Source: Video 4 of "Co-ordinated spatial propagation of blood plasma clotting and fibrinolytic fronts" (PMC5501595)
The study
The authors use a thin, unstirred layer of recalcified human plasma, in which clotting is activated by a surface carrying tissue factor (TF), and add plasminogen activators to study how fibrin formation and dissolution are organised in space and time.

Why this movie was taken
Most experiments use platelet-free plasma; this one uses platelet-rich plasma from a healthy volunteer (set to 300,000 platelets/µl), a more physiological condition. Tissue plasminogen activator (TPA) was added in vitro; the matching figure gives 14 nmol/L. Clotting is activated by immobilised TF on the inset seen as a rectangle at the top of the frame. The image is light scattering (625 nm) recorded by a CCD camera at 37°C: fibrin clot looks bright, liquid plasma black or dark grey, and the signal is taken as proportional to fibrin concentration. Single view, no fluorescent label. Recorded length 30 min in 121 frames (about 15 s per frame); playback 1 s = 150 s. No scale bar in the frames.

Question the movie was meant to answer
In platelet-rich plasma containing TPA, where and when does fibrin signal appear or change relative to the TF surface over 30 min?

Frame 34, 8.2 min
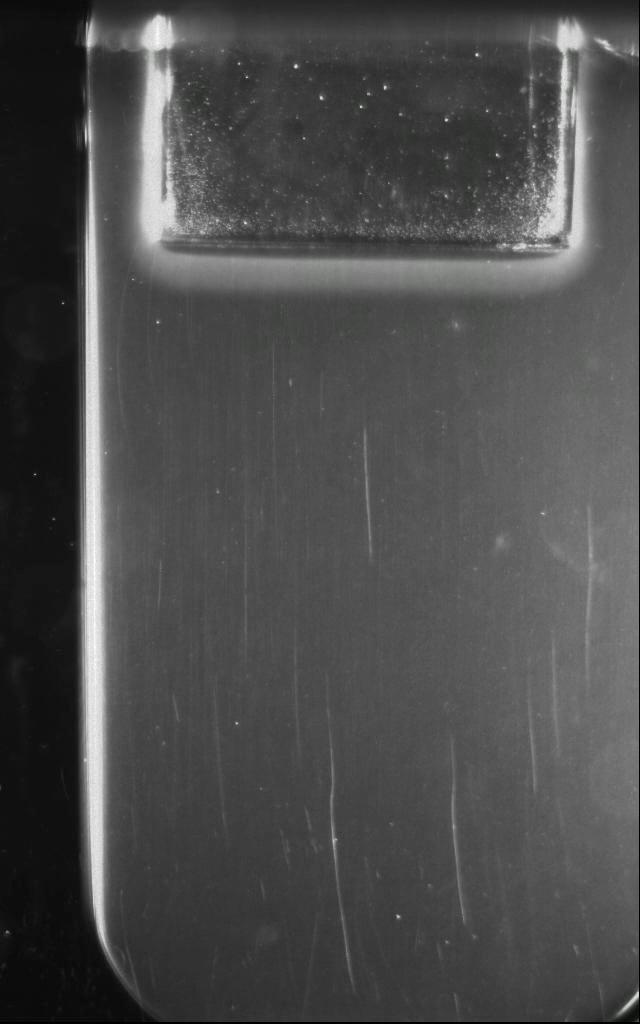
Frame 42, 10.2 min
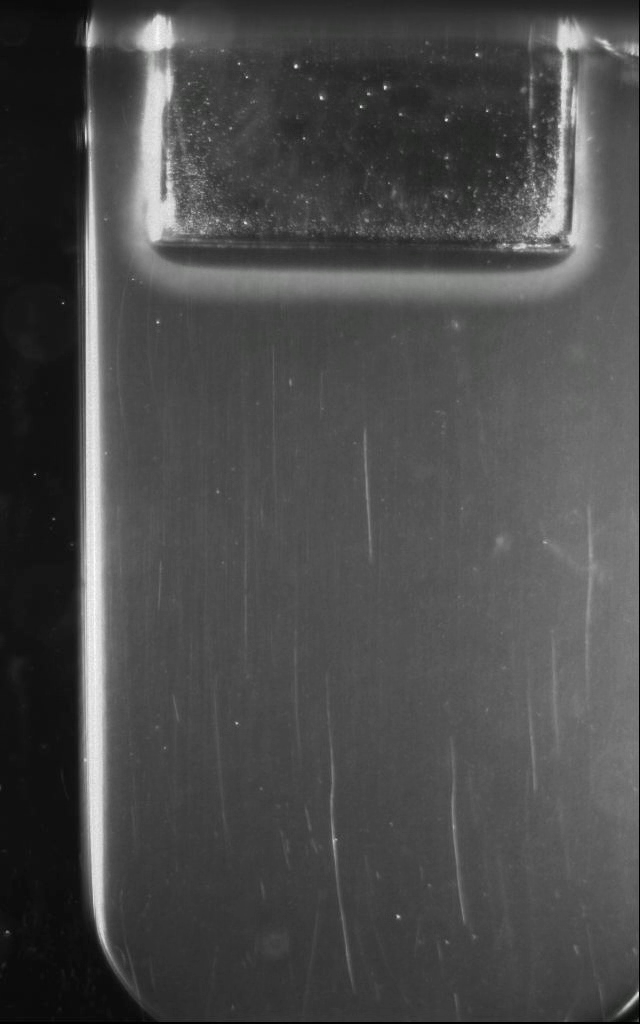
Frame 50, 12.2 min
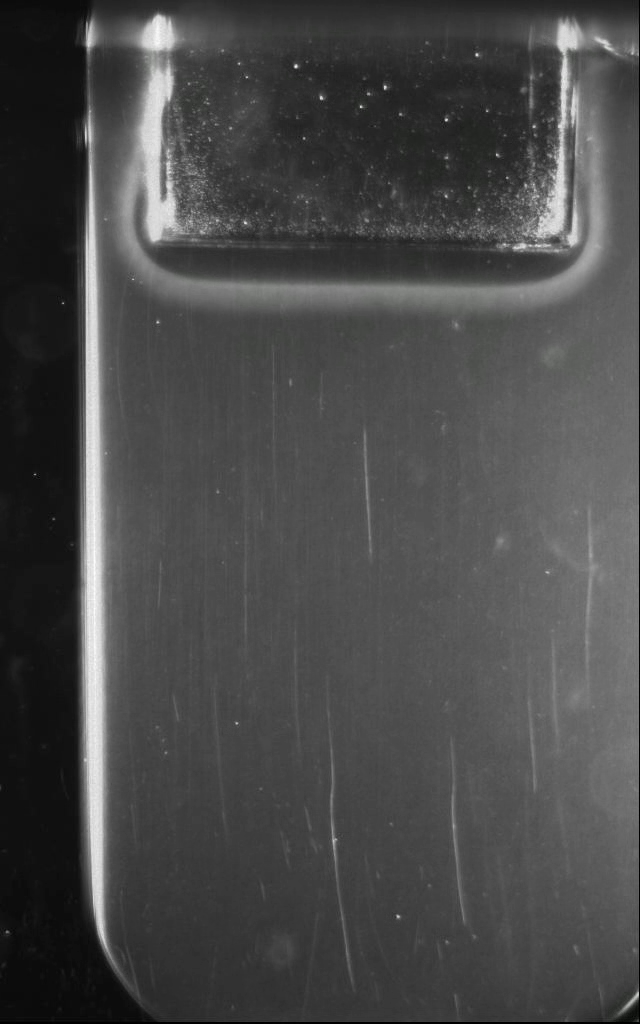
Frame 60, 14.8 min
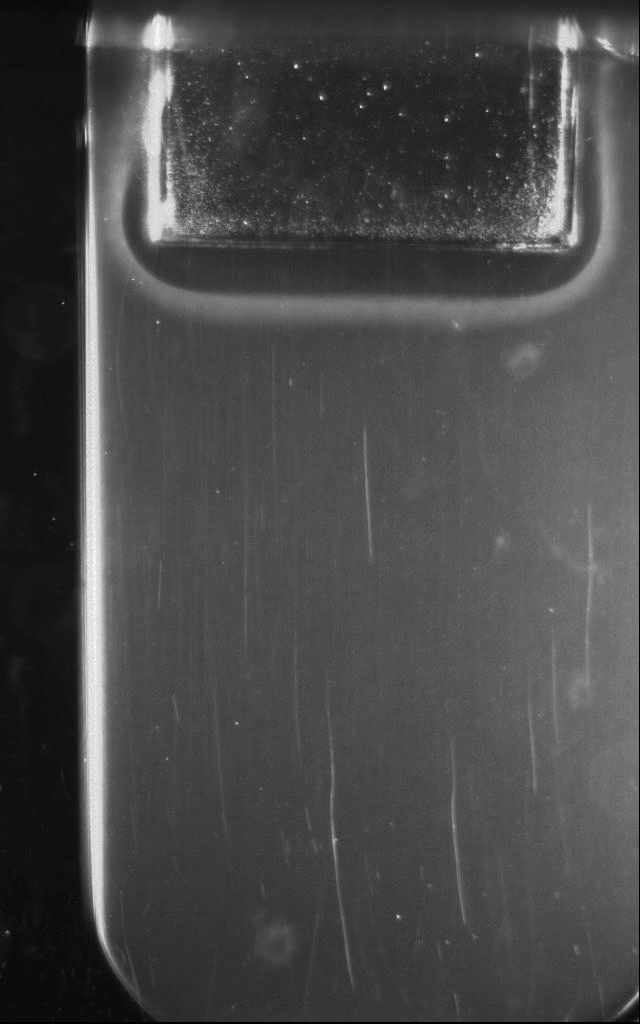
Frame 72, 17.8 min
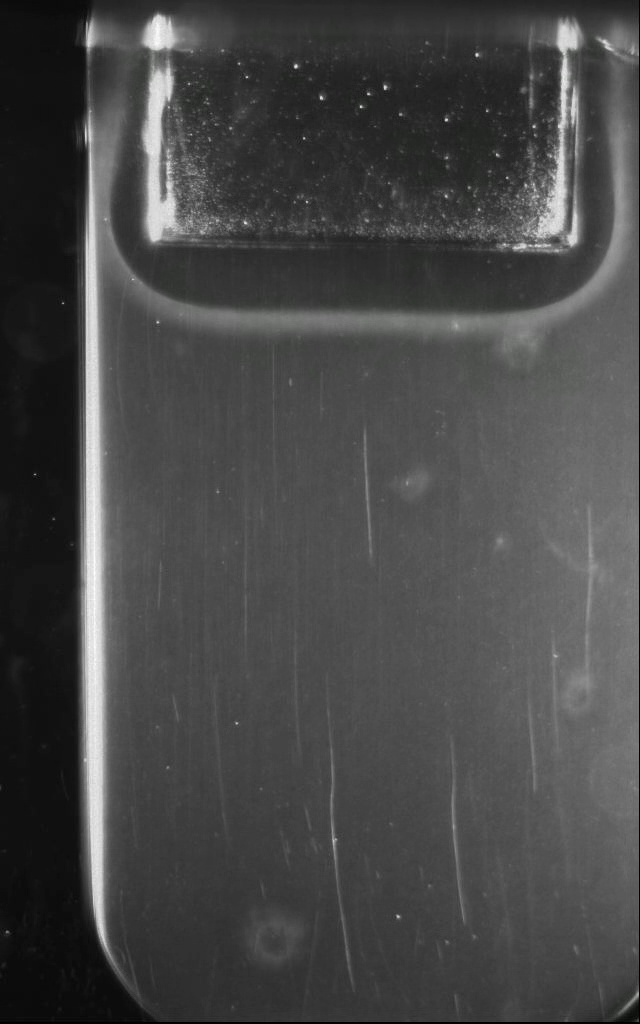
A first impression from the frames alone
Lysed plasma stays darker than the unclotted plasma, while the band that swept through it does not brighten. The zone behind the band is clearly darker than the starting platelet-rich plasma and stays dark for over 20 min. Lysis of fibrin alone should return platelets and their scattering to the liquid. If the band swept up platelets and carried them along, it should gain scattering as it travels, but it thins and dims until about 21-25 min. Large clumps left in place might show as specks, yet the gap looks smooth. The missing scattering therefore has no obvious destination in the frames. Guesses: platelets clumped and settled, degranulated or fragmented, or adhered to the chamber windows; or platelet gain in the band is masked by falling fibrin density. The notes record the darkening and call it nearly absent in the platelet-free movie; the missing scattering budget is the new point.

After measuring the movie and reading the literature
Dissolved platelet clot leaves plasma unusually clear
In both movies with platelets, but none of the three platelet-free movies with lysis, the liquid left after a clot dissolves scatters about a third less light than the plasma did before clotting, most likely because the platelets no longer float as separate cells, though where they went was not seen.

No test here identifies the platelets. There is no label, no inhibitor, no platelet-rich run without TPA, and the platelet-free plasma is from other donors and mostly frozen pools. What follows separates what is seen from what is inferred.

Seen: in S4 the liquid behind the fibrin band is darker than the same plasma before clotting, 0.68 at frame 51 and 0.64 at frame 121, in 8 of 8 column blocks, with no change outside the chamber. The band thins and fades, then levels off; it also thins without platelets. S6, the other platelet-rich movie, repeats the darkening (0.61). None of three platelet-free movies with lysis does: S3 and S5 return to 0.95-1.00, and S2 scatters around 1. So 2 of 2 against 0 of 3.

The reader's puzzle of missing scattering rests on a weak premise, that lysis returns single platelets and that scattering is conserved. The strip total does go negative (-2822 in S4, against +1649 in platelet-free S3). But platelet-rich plasma is known to lose diffuse scattering when platelets clump: dark-field brightness falls in microcapillaries (PMC13418586), and a stirred suspension turns transparent on clotting (PMC9505593). The total therefore cannot say where platelets went.

A further sign is a dim halo just ahead of the fibrin. With one fixed rule it is below 0.98 of distant plasma in 37 of 40 blocks in S4 and 38 of 40 in S6, against 4 of 160 in four platelet-free movies. It is present before any gap opens. So part of the loss begins before fibrin appears.

Inferred: platelets activated near the front cluster, and lysis does not re-disperse them (about 60%). Three measurements or facts do not help this. The gap lacks the coarse texture of the S6 corner, where clumps are visible. In that corner bright and dark changes nearly balance, unlike at the front. And platelet shape change can raise rather than lower scattering at some angles. Small unresolved aggregates, or platelets that swell or degranulate, remain open; sweeping by the band and settling may contribute.

The paper calls the platelet-rich pattern the same and shows the black gap in Fig 3C without comment; the supplement's Fig B picture could not be opened. Across eight searches I found neither the deficit behind a lysis front nor the halo, but the physics is ordinary. In these two movies brightness is not simply fibrin, because the platelet baseline moves.

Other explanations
(1) Degranulation, swelling, ballooning or fragmentation lowers scattering per platelet: fits platelet dependence, halo and the smooth gap; about 20% as main cause. Not tested.
(2) Platelets swept along or pulled by the band: if scattering added up, 510 in the band cannot hold a deficit of 2818 (S4 frame 121); clustering breaks that sum. About 10% as main cause, 35% as contributor.
(3) Settling to windows or downward, or sticking to the windows: fits the slow late decline, not the loss within minutes, and the gap also darkens beside the inset. About 7%. Direction of gravity not established.
(4) Fibrinogen consumption or plasma clearing: up to about 5% in platelet-free movies; rejected as main cause.
(5) Optical artefact: outside level constant; brighter platelet-free bands brighten, not darken, the plasma ahead (S1-S3, S5). About 3% for the gap. For the halo, optical coupling in turbid plasma is less firmly excluded, since no platelet-free sample is as turbid.
(6) Fresh platelet-rich plasma against frozen pooled platelet-free plasma (Methods), separate chambers and donors: a confounder with only two platelet-rich movies, perhaps one donor.

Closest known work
Nearest, opened by passages: PMC13418586, dark-field scattering of platelet-rich plasma falls during ADP aggregation in microcapillaries. Same: label-free scattering and direction of change. Differs: uniform ADP, no clot, no lysis front.
PMC9505593 (opened by passages): laser scattering through shape change, aggregation and clotting; liquid becomes transparent once platelets join one clot. Differs: stirred, diluted, low angles, no lysis; shape change alone raises the 12-degree signal.
PMC11427729 (opened by passages): platelet-rich plasma with t-PA; microaggregates merge into clusters with fibrin-poor gaps. Differs: confocal and turbidity, baseline absorbance subtracted.
PMC12283144 (opened by passages): lysis spreads from activated platelets; fluorescence only.
PMC5638243 (abstract only): absorbance falls on aggregation. PMC7998474 (abstract only): platelet distribution in contracting clots.
Left as new: the deficit behind a moving lysis front and the dim halo ahead of the fibrin, each in 2 of 2 platelet-rich movies.

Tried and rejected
Lamp, drift or display change: no. Fibrinogen clearing: too small. Strip sum as a test of where platelets went: clearly negative, but scattering is not conserved on clumping, so it locates nothing. Speck tracking for the gravity direction: dominated by fixed marks. Graininess as a sign of aggregates: not supportive; with the S6 corner as positive control, coarse clumps like those are not present in the gap. Spontaneous foci in S4: interior still above baseline (1.12 at frame 121), so not a lysed comparison. S6 corner as a model of the front: changes nearly balance, unlike the front.

